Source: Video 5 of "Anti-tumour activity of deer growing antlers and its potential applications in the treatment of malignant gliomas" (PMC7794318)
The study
The authors test water-soluble extract of deer antler velvet (DAV, from the antler tip) on human glioblastoma cell lines and on non-cancerous human lines, measuring viability, colony formation, migration, cell cycle and cell death.

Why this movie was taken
It is one of six scratch-assay videos. T98G glioblastoma cells or HACAT keratinocytes were grown to one day past confluence in 24-well plates, scratched with a pipette tip, washed, and kept in 0.5% serum medium alone (control), with DAV extract at 1 mg/mL, or with epidermal growth factor (EGF) at 10 ng/mL. The file is not labelled: from cell shape it is probably T98G, but which of the three treatments is not known. Single panel, transmitted light (633 nm laser, 10x objective), no fluorescent marker; the cell-free gap is the scratch. The methods give one image every 30 min for 15 h, at 37 °C and 5% CO2, with 2.07 µm pixels (field about 1.06 mm wide). No clock or scale bar.

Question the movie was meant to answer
Do the cells at the two edges move into the gap, in what manner, and how does the rate change over time?

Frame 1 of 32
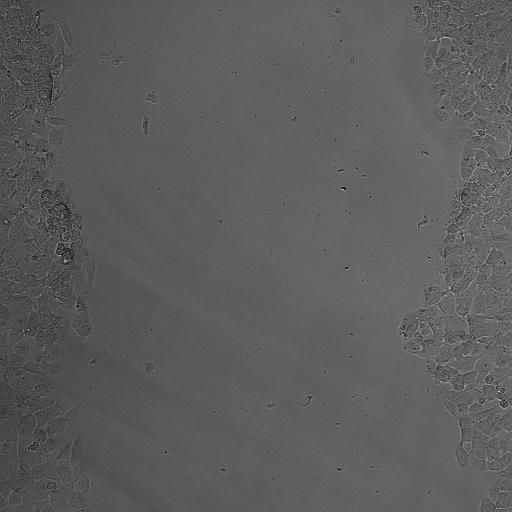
A confluent sheet of human cells, probably T98G glioblastoma, has just lost its middle to a pipette tip, and the cells along the two cut margins now face bare plastic on one side. Cells in such a margin normally lose contact restraint there, polarise toward the space, push out actin-driven (Rac, Arp2/3) lamellipodia, grip through integrin adhesions and pull their rear forward with myosin. Glioma cells in other studies often do this as loosely connected individuals, whereas keratinocytes advance as a cohesive sheet. With serum at 0.5%, division should add little over 15 h, so closure should report mostly motility, which EGF would be expected to raise through its receptor; which treatment this well received is unknown.

At this point the margins look freshly injured rather than migratory. The gap is roughly 0.65 to 0.8 mm wide, and its borders are ragged where the tip tore the sheet unevenly. Rounded, granular cells are heaped along parts of both margins, probably damaged or peeled back by the scratch, while flatter cells lie behind them and at some stretches of the edge. A few isolated cells or remnants remain in the gap, one of them spindle-shaped. No broad, organised front of lamellipodia is evident yet, and a single frame cannot show movement.

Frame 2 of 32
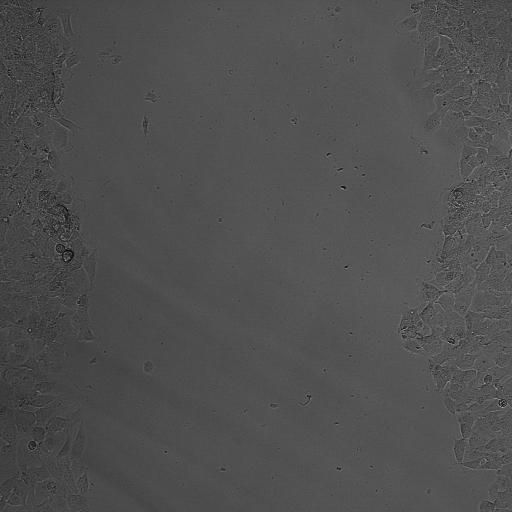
The wounded cells are recovering their adhesion and shape first, and the sheet as a whole has hardly moved. Over about 30 min, some of the rounded, granular cells on the margin that bulges into the gap flatten a little and blend into the layer, although a small focus change softens cell borders too and exaggerates this. On the opposite margin the granular heap stays rounded. Some of the bulge cells were therefore probably just peeled back, and are re-forming integrin adhesions and spreading by actin polymerisation; the heap may hold more damaged cells. Two cells beside it are round with sharp, smooth outlines and may be loosely attached or dying.

Some edge cells are already polarising. On the margin with the heap, one rounded cell becomes triangular with a pointed foot on the plastic, and a spindle-shaped cell reaches roughly 20 to 25 µm further out. These extensions are individual and scattered, as expected of glioma cells, but it is too early to exclude a cohesive front. The gap is almost as wide as before, so this looks like a slow phase of spreading.

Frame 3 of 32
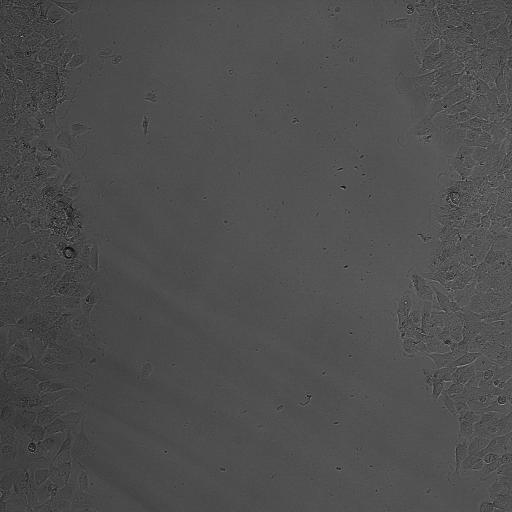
The margin cells are shifting from re-attachment to active protrusion, and both sides take part. On the side with the bulge, several front cells now extend thin, smooth-rimmed fans onto the plastic, the clearest about 40 to 60 µm across. Faint, rounded fans also lie ahead of the opposite margin, above its granular heap, where the front moves out by about 20 to 30 µm. These look like the lamellipodia missing from the first frame, probably sheets of Arp2/3-branched actin pushing the membrane forward. They appear at separate points, with no continuous leading edge between them.

Within the bulge, the granular cells flatten and elongate further, and one or two of its upper cells stretch outward into points. On the opposite margin, what is probably the earlier spindle-shaped cell now lies broader and roughly 20 µm farther out, as if its body has followed its extension. One round cell there has stayed round, while its smaller neighbour is no longer visible. The spindle-shaped cell isolated in the gap has barely moved.

The gap narrows by about 30 µm on average, mostly through these thin fans, so protrusion outpaces advance of cell bodies. The scattered starts favour individual, glioma-like migration.

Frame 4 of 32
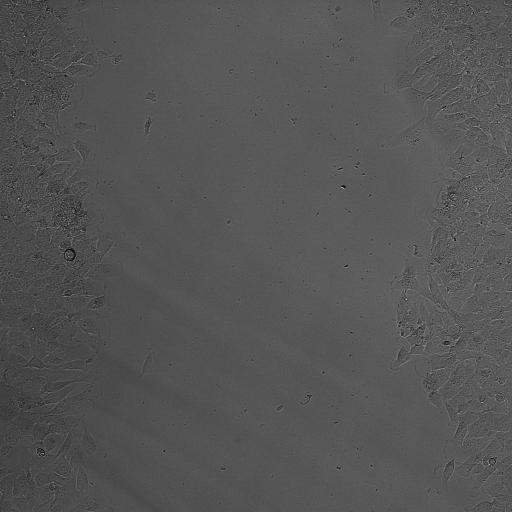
Slow spreading is giving way to real migration, as margin cells begin to move their bodies after their protrusions. On the margin with the bulge, the two clearest fans have pushed roughly 20 to 35 µm farther onto the plastic. The granular body of one has followed by about 20 µm, while a thin process behind it still reaches the sheet. This fits a cycle of actin protrusion, new integrin grip and myosin-driven retraction, with tip speeds near 40 to 70 µm/h. New points and fans also appear at the bulge's lower edge and farther along that margin.

The opposite margin keeps pace: several flat cells have become triangular or moved outward by about 10 to 30 µm, and its average front gains about as much as the bulging side, although the granular heap and the round cell there lag behind. One isolated oval cell in the gap has stretched into a spindle, so polarising does not require a neighbouring sheet. Leaders still advance separately, which supports the individual, glioma-like mode.

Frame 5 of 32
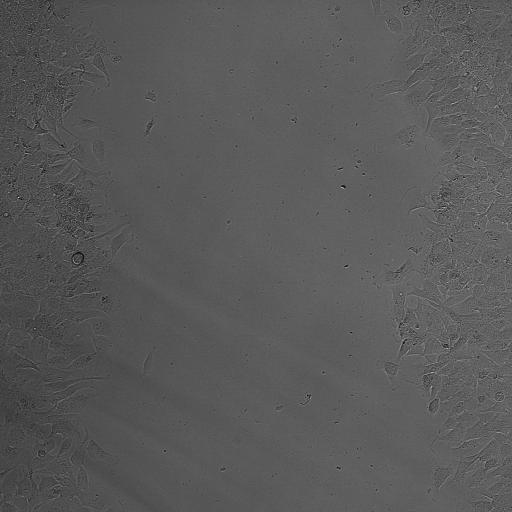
The leading cells are now breaking away from the sheet, so rear release has joined protrusion and grip. On the bulging margin, the large granular fan cell no longer shows the process that tied it to its neighbours. Below it, what is probably the cell that had reached out from the bulge's lower edge lies about 35 to 40 µm farther out, with open plastic behind it. Letting go would require weakened cell-cell contacts, adhesion disassembly and myosin-driven tail retraction. This strengthens the case for individual, glioma-like migration.

Recruitment is widening too. A cell beside the granular heap has put out a fan of roughly 50 to 60 µm, and the opposite margin now has several pointed or elongated leaders, one advanced by about 30 µm. The round cell there has shifted outward by 15 to 20 µm without spreading, perhaps carried by moving neighbours. The isolated spindles in the gap barely move, so being polarised is not enough for travel.

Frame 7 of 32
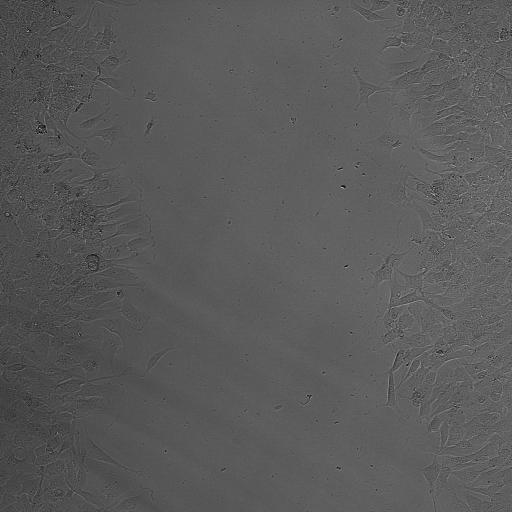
Recruitment has spread along nearly the whole length of both margins, and each front moves about 35 to 55 µm on average in roughly an hour. Beside the granular heap, a row of elongated cells extends side by side into the gap. Their parallel alignment suggests neighbours crowding and guiding one another, so this is loose streaming more than purely solitary escape, though gaps between them argue against a keratinocyte-like sheet. The unspread round cell drifts another 30 µm outward, consistent with being carried.

On the bulging margin, a star-shaped leader advances about 50 µm but keeps a rear process toward the sheet, and the recessed stretch beside the bulge pushes out faster than the bulge. The bulge gains less: its cells are joined by taut strands with concave edges, suggesting myosin tension against fixed adhesions, and its lower spindle lengthens along the margin instead of inward.

One isolated spindle cell now turns and extends about 45 µm into the gap, so my earlier view that such cells barely move no longer holds for it. The other two remain still and may be remnants.

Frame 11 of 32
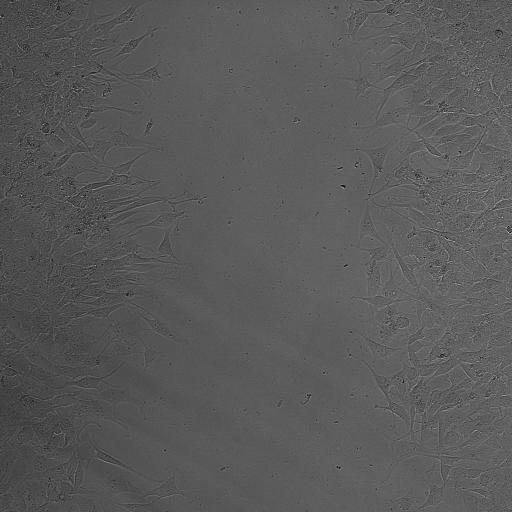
Migration continues on both margins but is already slowing, and the sheet is loosening into fingers as leaders outrun their followers. Over about 2 h the average gap shrinks by roughly 75 to 100 µm, to about 400 µm, and nearly half of that comes in the first 30 min. The aligned stream beside the granular heap is the exception: its tip lengthens by some 130 µm at a nearly steady 65 to 70 µm/h, so protrusion and adhesion turnover there stay in balance. Its leaders trail long, thin tails with open plastic between them, as expected of T98G, and rear release is probably the slow step.

On the bulging margin, cells beside the bulge fill the earlier recesses, so that front straightens while its foremost leader barely gains; over the last half hour this front stops advancing.

The unspread round cell has finally flattened into the layer, so it was slow to re-attach rather than dying. The isolated spindle pulls its front back without net progress, and the advancing front has almost caught it. Another isolated cell is reached by a leader, while a dark spindle remains inert.

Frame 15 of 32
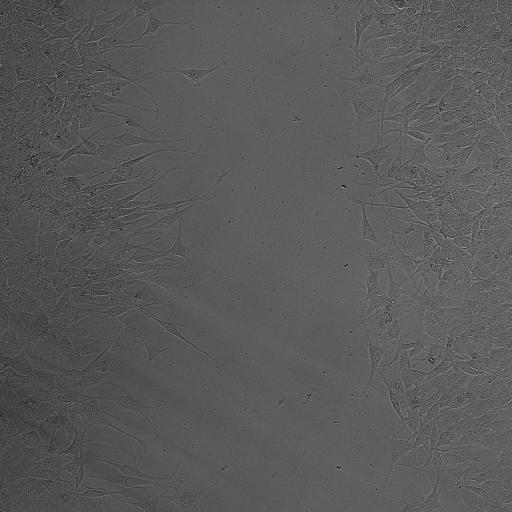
Closure has become one-sided: the margin with the granular heap keeps migrating, while the bulging margin stalls. Over about 2 h, leaders on the heap side move their tips roughly 35 to 110 µm inward, narrowing the gap to about 240 to 300 µm at the most advanced ones, and the whole front there gains some 30 µm while the opposite front gains almost nothing. One leader's body travels some 95 µm at a nearly steady rate, about 45 µm/h, drawing out a thin tail behind it. Here adhesion turnover apparently keeps pace with protrusion at the front, while rear release lags.

On the bulging margin, a pointed leader retracts and several edge cells lengthen along the border instead of across it. One new long process reaches outward, and a flat cell with a faint, pointed front emerges farther along, but the front as a whole hardly gains. Tension between connected neighbours may be steering these cells sideways. The margins share one medium, so treatment alone cannot explain their difference.

The inert dark spindle shifts back toward the sheet and seems to join an elongated cell, perhaps pulled in.

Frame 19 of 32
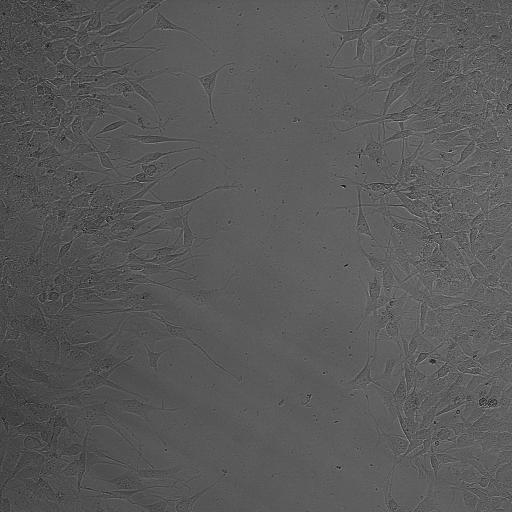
The bulging margin has restarted, so its stall was a pause, although the heap side still gains more. Over about 2 h, a spindle lying along that border turns its front inward and spreads a fan roughly 40 to 50 µm into the gap, and the flat cell farther along carries its body about 30 µm inward behind a broad, faint front. A branched cell and several thin processes also reach out. These edge cells have probably re-polarised, with new actin protrusions escaping the sideways pull of their neighbours.

On the heap side, progress is uneven. One spindle's body moves about 60 µm while its tip gains only about 30 µm, shortening its tail, so myosin-driven rear release is catching up. Another mostly lengthens its process, by about 55 µm. The detached leader swings a new process of some 75 µm along the gap, so direction is not fixed by the wound. Opposing tips are now about 190 to 230 µm apart.

One large cell within the heap-side sheet has rounded and shows a dark bar across its middle, like chromosomes on a metaphase plate, so some cells probably still divide in 0.5% serum. A darker round pair deep in the other sheet and a ring-shaped round cell beside the stream show no such bar and could be dividing, dying or loosened.

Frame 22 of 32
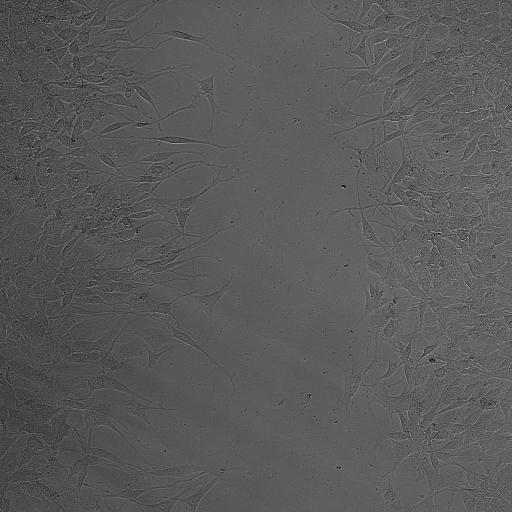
Migration continues on the heap side, but it now advances the followers more than the foremost tips. Over about 1.5 h, two spindles there carry their bodies some 50 to 60 µm inward. One extends its tip about 80 µm and still trails a long tail, so adhesion turnover and contraction keep pace with protrusion. The former front tip gains nothing, and the detached leader remodels its processes almost in place while a follower's process reaches it. The narrowest opposing tips remain roughly 170 to 190 µm apart.

The bulging margin makes almost no net advance. Its fan-bearing cell shifts inward by some 25 µm but re-extends along the border, and a branched cell draws back about 25 to 30 µm while keeping one long process outward. Only the flat cell keeps a stable direction, moving about 25 µm inward behind its broad front.

The round cell with the central bar splits: two dark bands separate within about 30 min and two daughters lie side by side by the next frame, so this was a mitosis. The ring-shaped cell beside the stream is still round after about 2.5 h, which argues against ordinary mitosis, and the dark pair in the other sheet is losing its outlines without a clear fate. Another granular cell on that margin rounds up for up to an hour, then loses its outline without visible daughters.

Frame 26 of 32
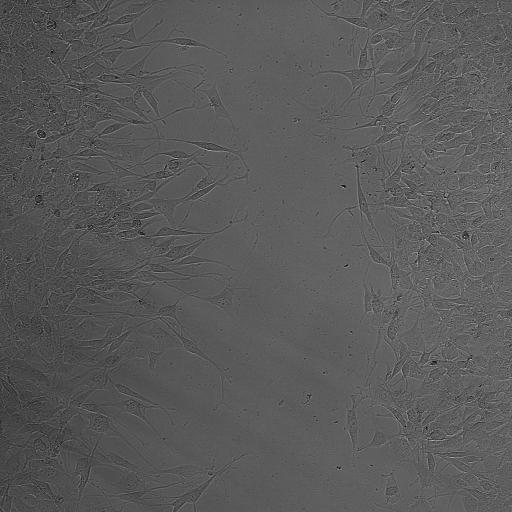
Net closure is now slow, about 10 µm/h, although individual cells remain motile, because much of their movement brings up followers or runs along the gap. Over about 2 h, a long-tailed spindle beside the heap carries its body some 65 to 75 µm inward, but its tip gains little and bends along the gap until it meets a neighbour's tip. A triangular cell behind that neighbour lengthens into a spindle and moves about 65 µm to lie alongside it, suggesting contact guidance. Other leaders gain roughly 20 to 40 µm, and the closest opposing tips are about 150 to 170 µm apart.

On the bulging margin, the fan-bearing cell stretches along the border, and a lower spindle travels some 60 to 70 µm parallel to it. Front-rear polarity evidently persists without a stable inward direction there, except in the flat cell, which moves another 20 to 25 µm inward.

Two kinds of round cell appear within the sheets. A large, clear one near the back of the bulging sheet shows a dark central bar, becomes two adjacent cells within 30 min and re-spreads, a second probable mitosis. Several others are smaller, dense and compact, and stay round for at least 1.5 h without a bar or daughters, so death or detachment is likelier for these.

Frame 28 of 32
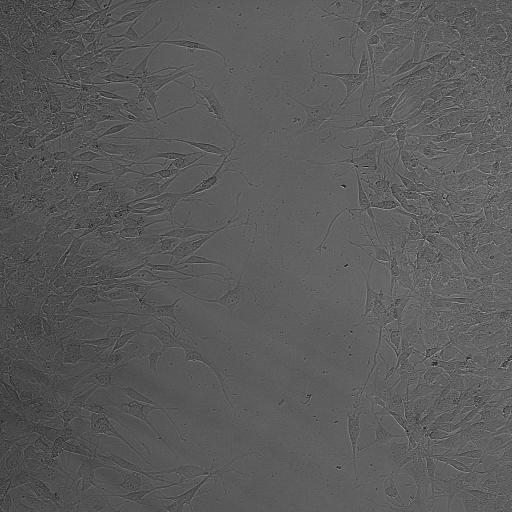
The bulging margin is protruding into the gap again. Over about 1 h, one cell there sends a thin process roughly 60 to 70 µm inward. The flat cell ahead of that border, which has been creeping inward for hours, moves its body about another 20 µm and spreads a broad, faint, arc-rimmed front, probably a lamellipodium, so this older style of migration persists here beside the thin processes. The closest opposing tips are about 100 to 120 µm apart, largely because of this cell's front.

Heap-side leaders mostly remodel. One spindle moves about 20 to 25 µm and swings a process along the gap until three tips converge; a fan cell becomes more compact and shows a long process parallel to the wound. Contact with neighbours probably redirects actin protrusion sideways.

Most of the compact dark round cells disappear, some between consecutive frames, and no daughter cells show at their sites. That fits detachment or death better than division, although a flattened cell hidden in the crowded layer cannot be excluded. The ring-shaped cell beside the stream is still round after more than 5 h, far longer than the mitoses seen here.

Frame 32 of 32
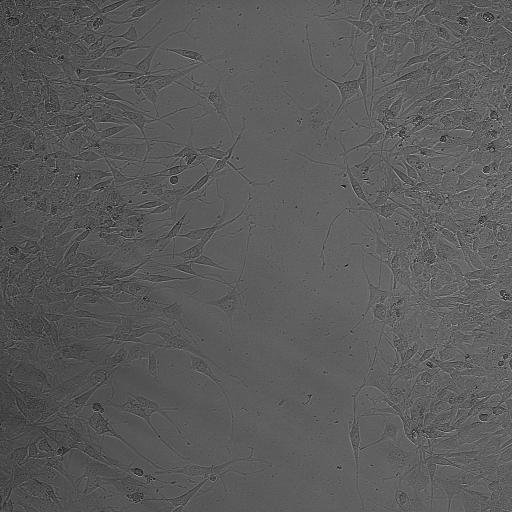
The wound is still open at the end, with processes continuing to explore while cell bodies bring little net closure. Over about 2 h, fine processes bring the nearest opposing tips to about 80 to 100 µm apart, but bodies across much of the gap remain roughly 250 µm apart. On the bulging margin, a triangular cell replaces its inward process with one reaching about 90 to 100 µm, largely along the gap. A heap-side leader moves its body about 30 to 35 µm and extends its process further, mostly parallel to the wound. Actin protrusion and adhesion evidently continue without stable inward polarity. Overall, the fronts started slowly, advanced fastest between about 1.5 and 3.5 h, then slowed well before meeting.

Dark, round cells now accumulate abruptly in both sheets, from about five to about twenty in the last 1.5 to 2 h. Several stay round for 1 h or more, and some look lumpy, like blebbing; beside one follower, lumpy material is replaced within 30 min by a compact dark ball. None shows a clear metaphase bar, so death or detachment seems likelier than division for many, although the movie ends before their fate is visible. Low serum, crowding, imaging stress or treatment could contribute; this movie cannot separate them.

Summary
Probably T98G cells, judged by their spindle shapes, close this wound by polarising toward open plastic, protruding, gripping and pulling the rear forward; the actin, integrin and myosin machinery is inferred. From 0 to 1 h, some scraped, rounded margin cells re-spread, and the first scattered fans appear on both sides. By 1.5–2 h bodies follow and some leaders detach. By 5 h aligned streams and separate leaders have narrowed the average gap from about 700 to 400 µm.

After that the margins diverge. The heap side gains about another 100 µm by the end, with one leader's body travelling about 45 µm/h for 2 h. The bulging side gains only about 25 µm: it stalls from about 5 to 7 h, restarts briefly near 9 h, then turns much of its movement along the border. One flat cell there is an exception, creeping inward about 100 µm over 6.5 h behind a broad front. After about 10.5 h followers catch up and processes swing sideways, so protrusion yields little closure. At 15.5 h the average gap is still about 270 µm, although fine tips approach within 80–100 µm. At least two cells probably divide along the way, and dark, round cells accumulate abruptly in both sheets at the end.

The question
The movie answers clearly that cells from both edges enter the gap, and shows fairly clearly how: loosely connected individuals and streams with trailing tails, rather than a cohesive sheet (frames 4, 11 and 22). The companion movies support this reading: three show cohesive, keratinocyte-like fronts, and the other two show spindle cells like these. The rate is also answered, within measurement error. Both margins combined close at about 45–55 µm/h in the first 1.5 h, about 85 µm/h from 1.5 to 3.5 h, about 30 µm/h to 5 h, about 15 µm/h to 10.5 h and about 10 µm/h afterwards, leaving the wound open. Tips and bodies give different widths, so these are estimates. The movie cannot show whether DAV or EGF changed migration, since the treatment is unknown and none of the companion wells is labelled as a control.

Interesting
First, the two margins behave differently in one medium after 5 h. Local density, scratch damage or tension along the border could set polarity. I am confident of the difference in this well, not of its cause. Replicate wounds, traction microscopy and mild myosin inhibition would test it.

Second, broad early fans mostly give way to long, thin processes, and advance slows before the fronts meet, so head-on contact cannot be the main brake. Both companion spindle-cell movies also slow before closing, so the slowing is probably not peculiar to this well's treatment; fading injury signals, low serum or thinning of the front fit better. I am fairly sure of the shape change and unsure of its cause. Live actin and Rac reporters, with serum or EGF added at 8 h, could separate these.

Third, two fates of round cells can be told apart. Two large, clear cells show a central bar and become two cells within about 30 min (frames 19–21 and 24–25), so division continues in low serum. The smaller, dense cells stay round for 1.5 h or more, vanish without visible daughters, or accumulate late with lumpy outlines, which suggests death or detachment with moderate confidence. Dark cells also increase late in both companion spindle-cell movies, so this need not reflect the treatment here. A histone reporter with caspase and membrane-permeability dyes, plus unilluminated controls, would test this.

